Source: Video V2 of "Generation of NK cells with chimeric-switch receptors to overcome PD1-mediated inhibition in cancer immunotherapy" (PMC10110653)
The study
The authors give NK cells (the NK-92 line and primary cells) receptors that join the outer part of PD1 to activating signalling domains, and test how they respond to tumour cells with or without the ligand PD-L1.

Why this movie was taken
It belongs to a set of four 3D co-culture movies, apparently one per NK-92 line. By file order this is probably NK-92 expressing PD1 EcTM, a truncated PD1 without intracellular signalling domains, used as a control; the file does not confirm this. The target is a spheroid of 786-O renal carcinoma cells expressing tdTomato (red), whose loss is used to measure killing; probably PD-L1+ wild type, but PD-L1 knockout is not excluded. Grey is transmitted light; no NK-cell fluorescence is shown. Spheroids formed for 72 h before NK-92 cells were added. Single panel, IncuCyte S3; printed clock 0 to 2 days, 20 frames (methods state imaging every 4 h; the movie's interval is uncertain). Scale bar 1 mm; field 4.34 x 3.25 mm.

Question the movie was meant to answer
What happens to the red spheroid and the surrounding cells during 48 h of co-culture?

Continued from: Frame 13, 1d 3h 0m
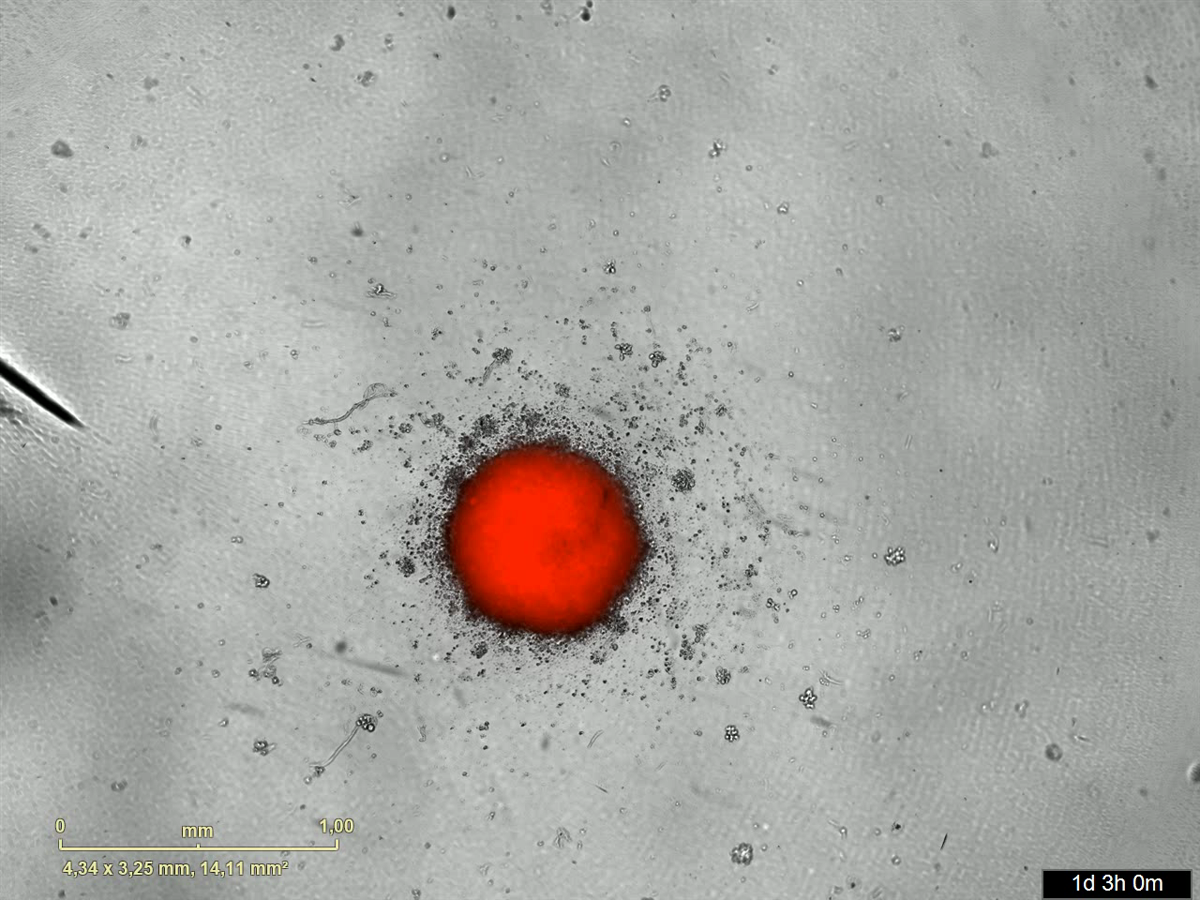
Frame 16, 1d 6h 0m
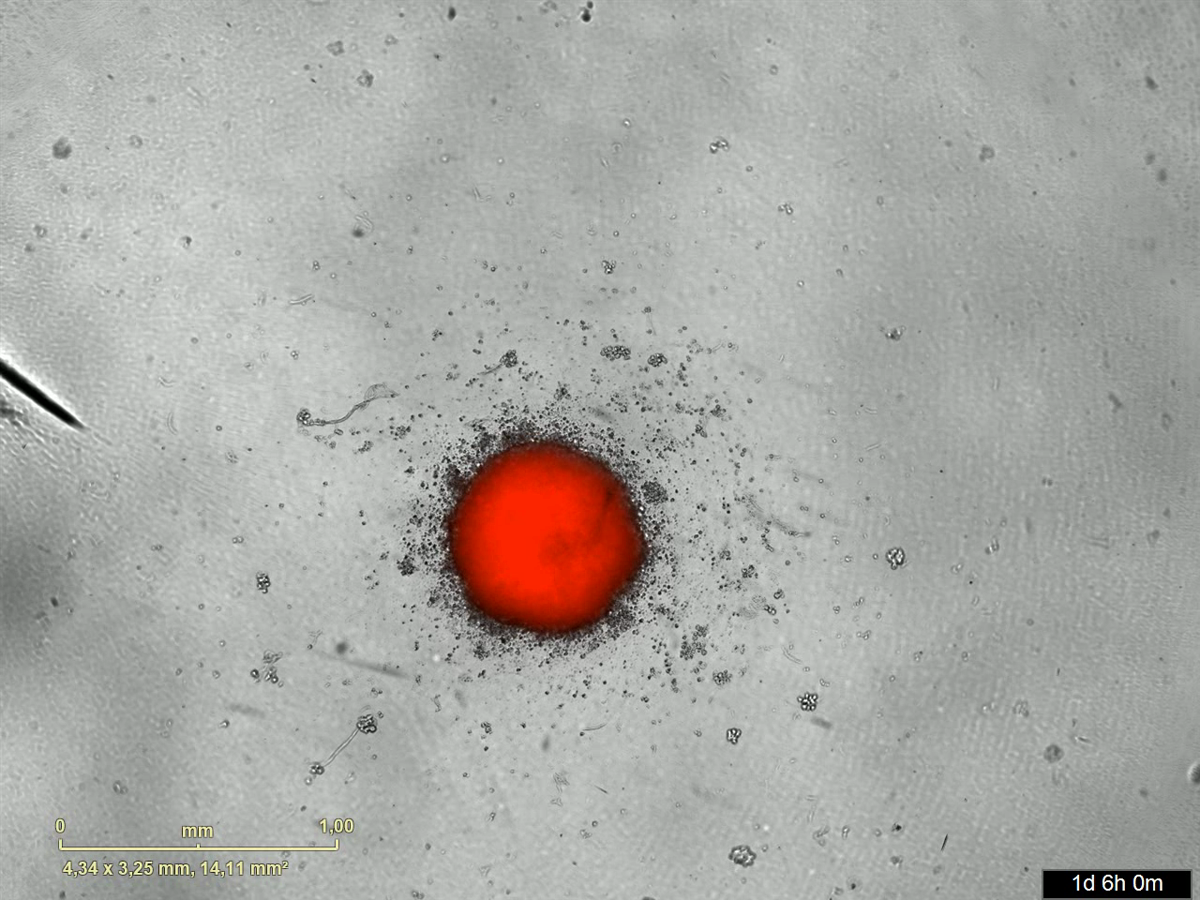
The presumed NK-92 clumps keep merging with one another and with the cuff, but the tumour they surround loses very little more label. The clump approaching from the flank opposite the strands barely moves in the first hour, advances about 90 µm in the second and slows as it meets the cuff, close to the rim. This stop-and-go travel fits a clump pulled by crawling cells and held where it grips, although one that slips free and rolls could look similar.

The dense clumps along the tumour's upper edge crowd together and are mostly absorbed into the cuff by 6 h. Farther out, two clumps apparently join into one elongated group, so adhesion between NK cells still competes with contact with the tumour. Another small clump appears at the outer tip of a strand, perhaps caught there.

The tumour's labelled area and total tdTomato slip by only 1–2% over these three hours, so the faster peripheral loss of 12–24 h has slowed. The margin remains dimmer than at the start, and the tumour does not regain that loss. A faint dim streak inside it could be a crease or overlying cells, so it is not evidence of killing.

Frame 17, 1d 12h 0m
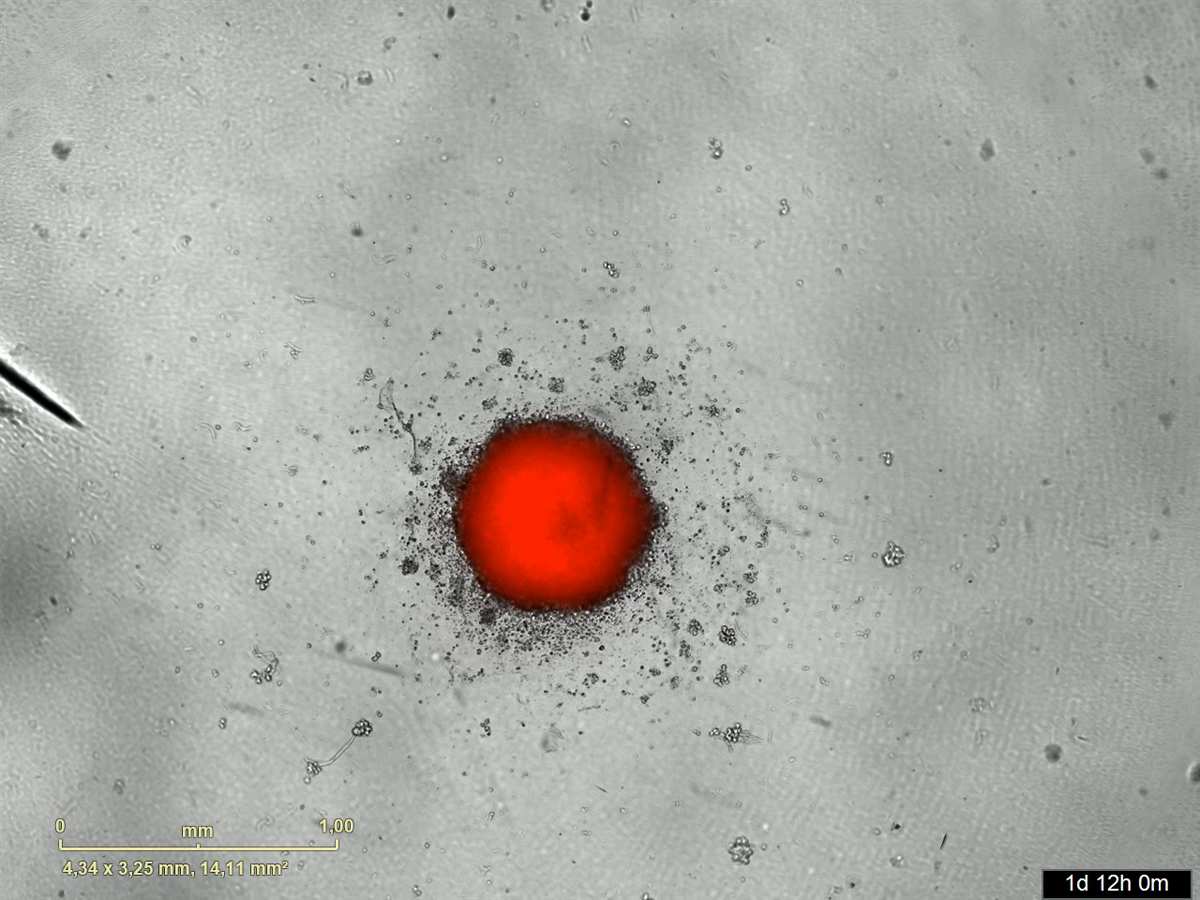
The tumour slides about 80 µm, mostly toward its upper edge, and in doing so shows that much of the cuff was not bound to it. The well's marks stay put, so the movement is real, and the dim streak and patch travel with the tumour in nearly the same orientation, so it slid with little rolling. Traction from crawling NK-92 cells could pull it, but a disturbance of the loosely held spheroid is as likely.

A broad bed of fine particles and cells is left behind the lower rim, while the upper cuff is now narrow, probably overrun or compressed. My earlier idea that docked clumps mostly spread over the tumour surface therefore overstated NK–tumour contact.

Above the tumour, presumed NK cells gather into several new clumps, and one strand swings round so that its clump now lies close to the cuff.

The labelled outline keeps its area, with height and width each changing by less than 2%. The outer 100–150 µm of the tumour dims a little further and total tdTomato falls about 2%, so any continuing loss is slow and confined to the periphery.

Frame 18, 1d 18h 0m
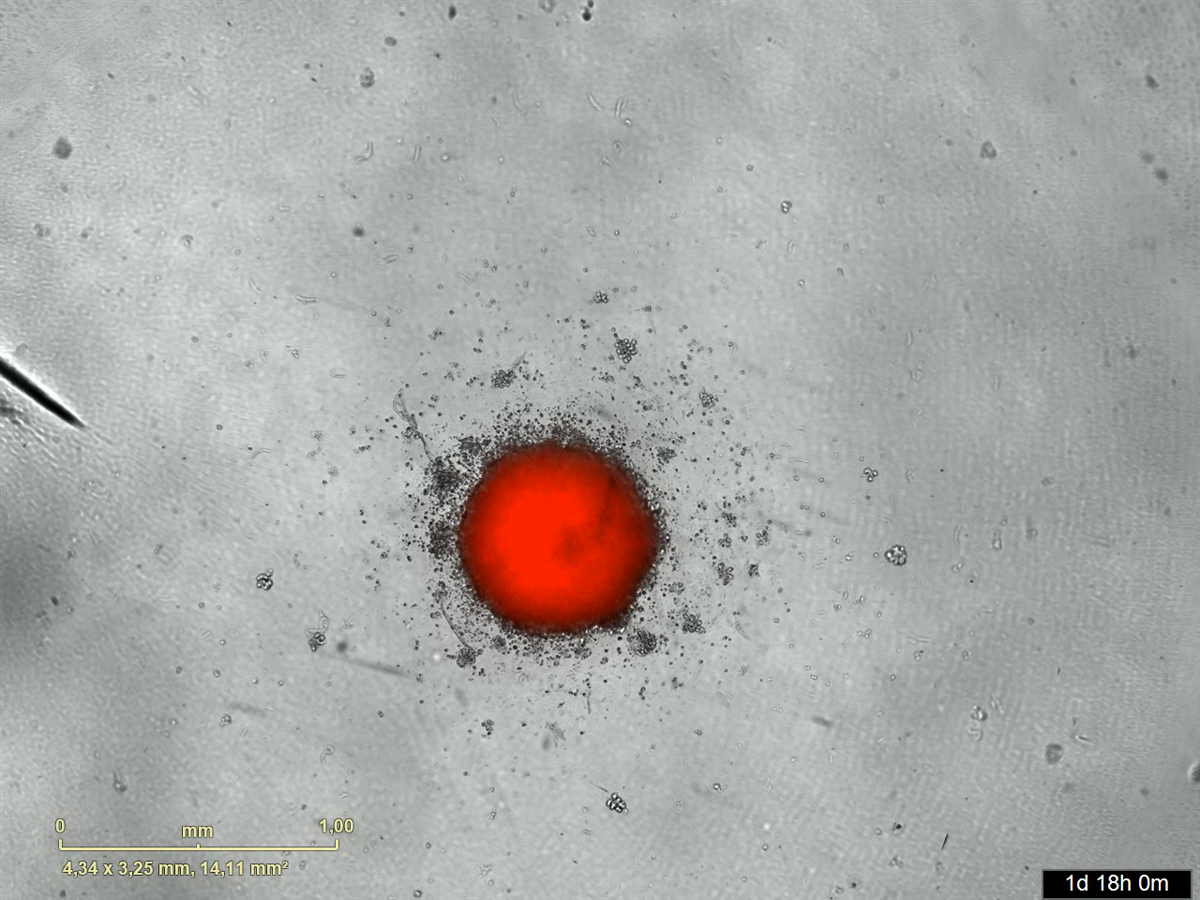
The tumour slides back about 80 µm, nearly undoing its earlier displacement, and its labelled mass hardly changes. A broad cuff of cells and fine particles is exposed again at the upper rim as the tumour covers part of the lower bed. This reversal favours a loosely held spheroid shifting over material on the well floor, perhaps settling back, rather than sustained NK traction.

The presumed NK-92 cells keep consolidating. Dense clumps now line the flank near the upper strand, a compact ball sits beside the lower rim opposite, and the clumps above the tumour are fewer and larger. A strand with a clump at its end now lies against the cuff; it may be the pair-linked strand last seen several hundred micrometres out, but six-hour sampling cannot confirm that.

Tumour area and total tdTomato stay within about 1%, although the margin dims slightly more. The dim streak and patch keep their orientation and look slightly more distinct, but focus or overlying cells could explain this. Close NK contact therefore adds little net loss over these six hours.

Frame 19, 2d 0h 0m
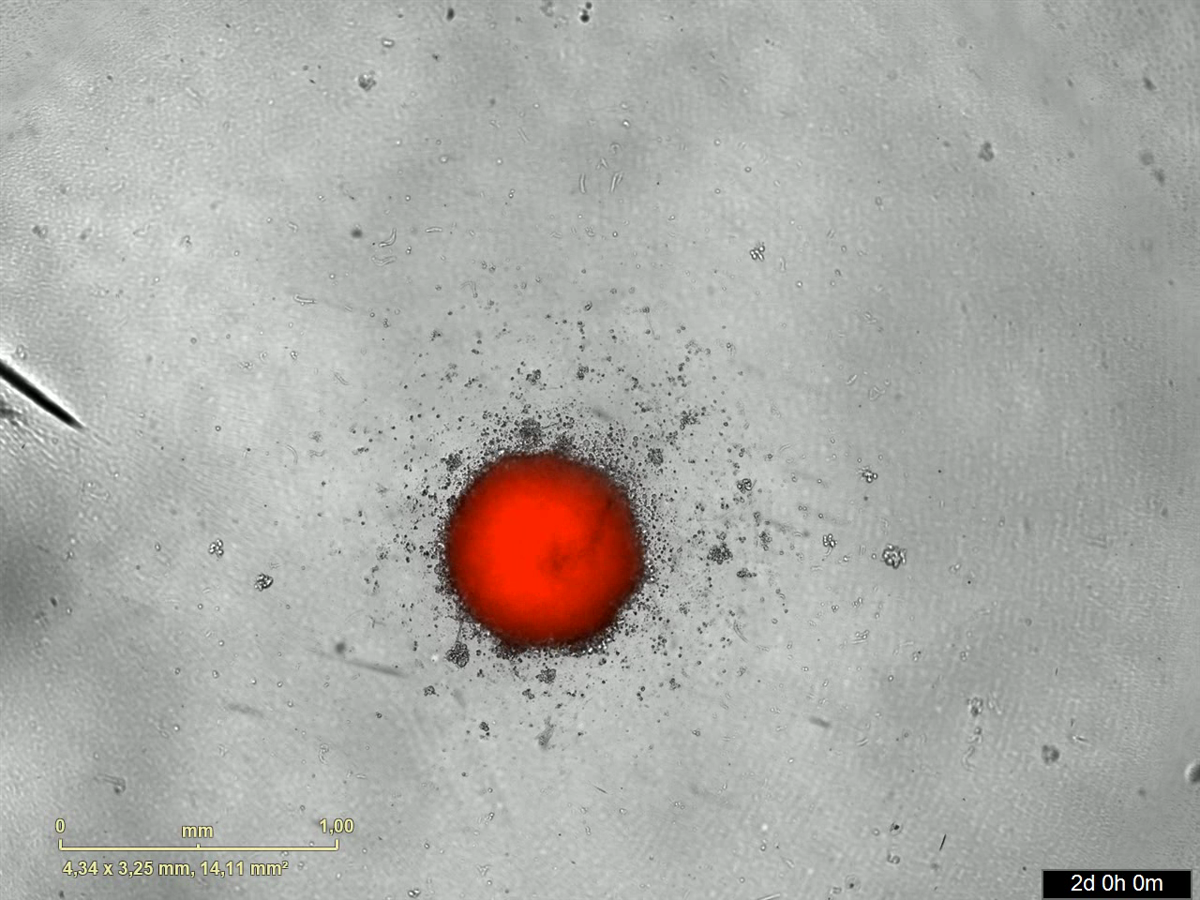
After two days with the presumed NK-92 cells, the tumour remains a continuous mass about 0.7 mm across but has lost some tdTomato from its periphery. Its displayed signal is about 17% below the start and 22% below its 6 h peak, and its brightly labelled interior covers about 28% less area, although the faint outer outline is almost unchanged. A partly dead outer shell fits this, though overlying cells could also shade the rim. This spheroid stays close to the least affected companion well (about 13% signal loss) and far from the two in which a thick unlabelled shell forms (about 40–50%). The result fits weak native killing by EcTM cells, but only an NK-free spheroid could separate it from compaction or growth.

The tumour slides another 55–60 µm, diagonally toward the left flank, with its internal streak keeping its orientation. This weakens my idea that it was settling back, and it looks more like loose wandering. The dense clumps lining that flank are no longer distinct. The tumour's new edge does not reach all of their former positions, so some must have moved or dispersed. A broad bed of cells and fine particles lies open on the opposite, upper side.

NK aggregates still rearrange: two large clumps above the tumour are gone from their places and a new one sits at the upper cuff, perhaps formed from them. The ball beside the lower rim and the upper strand are no longer distinct, while a strand-linked clump persists nearby, so NK–NK adhesion remains prominent.

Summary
The 786-O tumour cells hold together as a spheroid about 0.7 mm across, and the presumed NK-92 cells begin their attack from its surface. They start dispersed (0 h), crowd toward the tumour within an hour, and by 4 h form balls about 100 µm across while the outer field empties. Early settling and rolling probably gave way to clump crawling, with NK–NK adhesion competing with tumour contact. Balls dock at 5 h. Fine particles build up near the rim from the first hours, and by 12 h a cuff of them and cells surrounds the tumour. Clumps keep arriving and rearranging to 48 h, but slides of roughly 55–80 µm after 1 d 6 h show that much of this cuff lies on the well floor, unbound to tumour.

The tumour first swells by about 8% in area (to 6 h), then rounds up, loses its notch and shrinks, mostly between 12 and 24 h. It stays continuous, but its margin dims on all sides. By 48 h its displayed tdTomato signal is about 17% below the start and 22% below the 6 h peak. Its bright interior is about 28% smaller, while the faint outer outline is nearly unchanged. Engaged NK cells would kill by releasing perforin and granzymes, but this movie shows neither synapses nor granule release.

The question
Largely answered for this well. The presumed NK cells gather, clump and surround the spheroid (0 h, 4 h, 24 h), and it survives 48 h without fragmentation, with a modest loss of tdTomato from its outer layer (0 h against 2 d 0 h). The companion movies give scale. One spheroid (file 11) behaves much like this one, losing about 13% of its signal. Two others (files 13 and 14) lose about 50% and 38% and grow a thick, dark, unlabelled shell around a shrinking bright core. This well thus belongs with the weak killers, as expected for a receptor that does not signal, and by file order this supports EcTM. If all four share a target, the strong killing in two wells would suggest that it carries PD-L1, but line and PD-L1 status remain unconfirmed. In other work, NK cells entered spheroids of parental 786-O less than those of the same line with VHL restored (PMC12311085), which could help explain weak native killing. The small loss here could still include compaction, shading by the cuff or a near-saturated display, and the fine particles could come from either cell type. An NK-free spheroid and raw intensities would settle how much is killing.

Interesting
1. The tumour's notch disappears while the dim streak beside it, already present at 0 h, keeps its orientation. Two lobes may be fusing under tissue tension, with the streak as their seam; this would also mean that the streak is not NK damage. Moderate confidence. Test: confocal sections with E- or N-cadherin staining, with and without NK cells or myosin inhibition.

2. Strands link some clumps, including one roughly 250 µm long with clumps at both ends at 1 d 6 h, and at 2 d a thin strand seems to join a clump to the tumour. Similar strands occur in companion wells, whether killing is weak or strong, so they are not a sign of either. They could be released DNA, matrix, cell processes or stray fibres, and could guide or trap NK cells. Low confidence. Test: membrane, actin and DNA dyes, DNase, and cell-free wells.

3. NK clumping alone probably does not explain the weak killing. Equally large clumps form by 4 h in the two companion wells where the tumour is later heavily damaged, so what the cells do after contact, perhaps receptor signalling, matters more. Moderate confidence, with one well per condition. Test: label NK cells and measure contact time, degranulation and caspase activity in each line, with and without PD-L1 on the target.

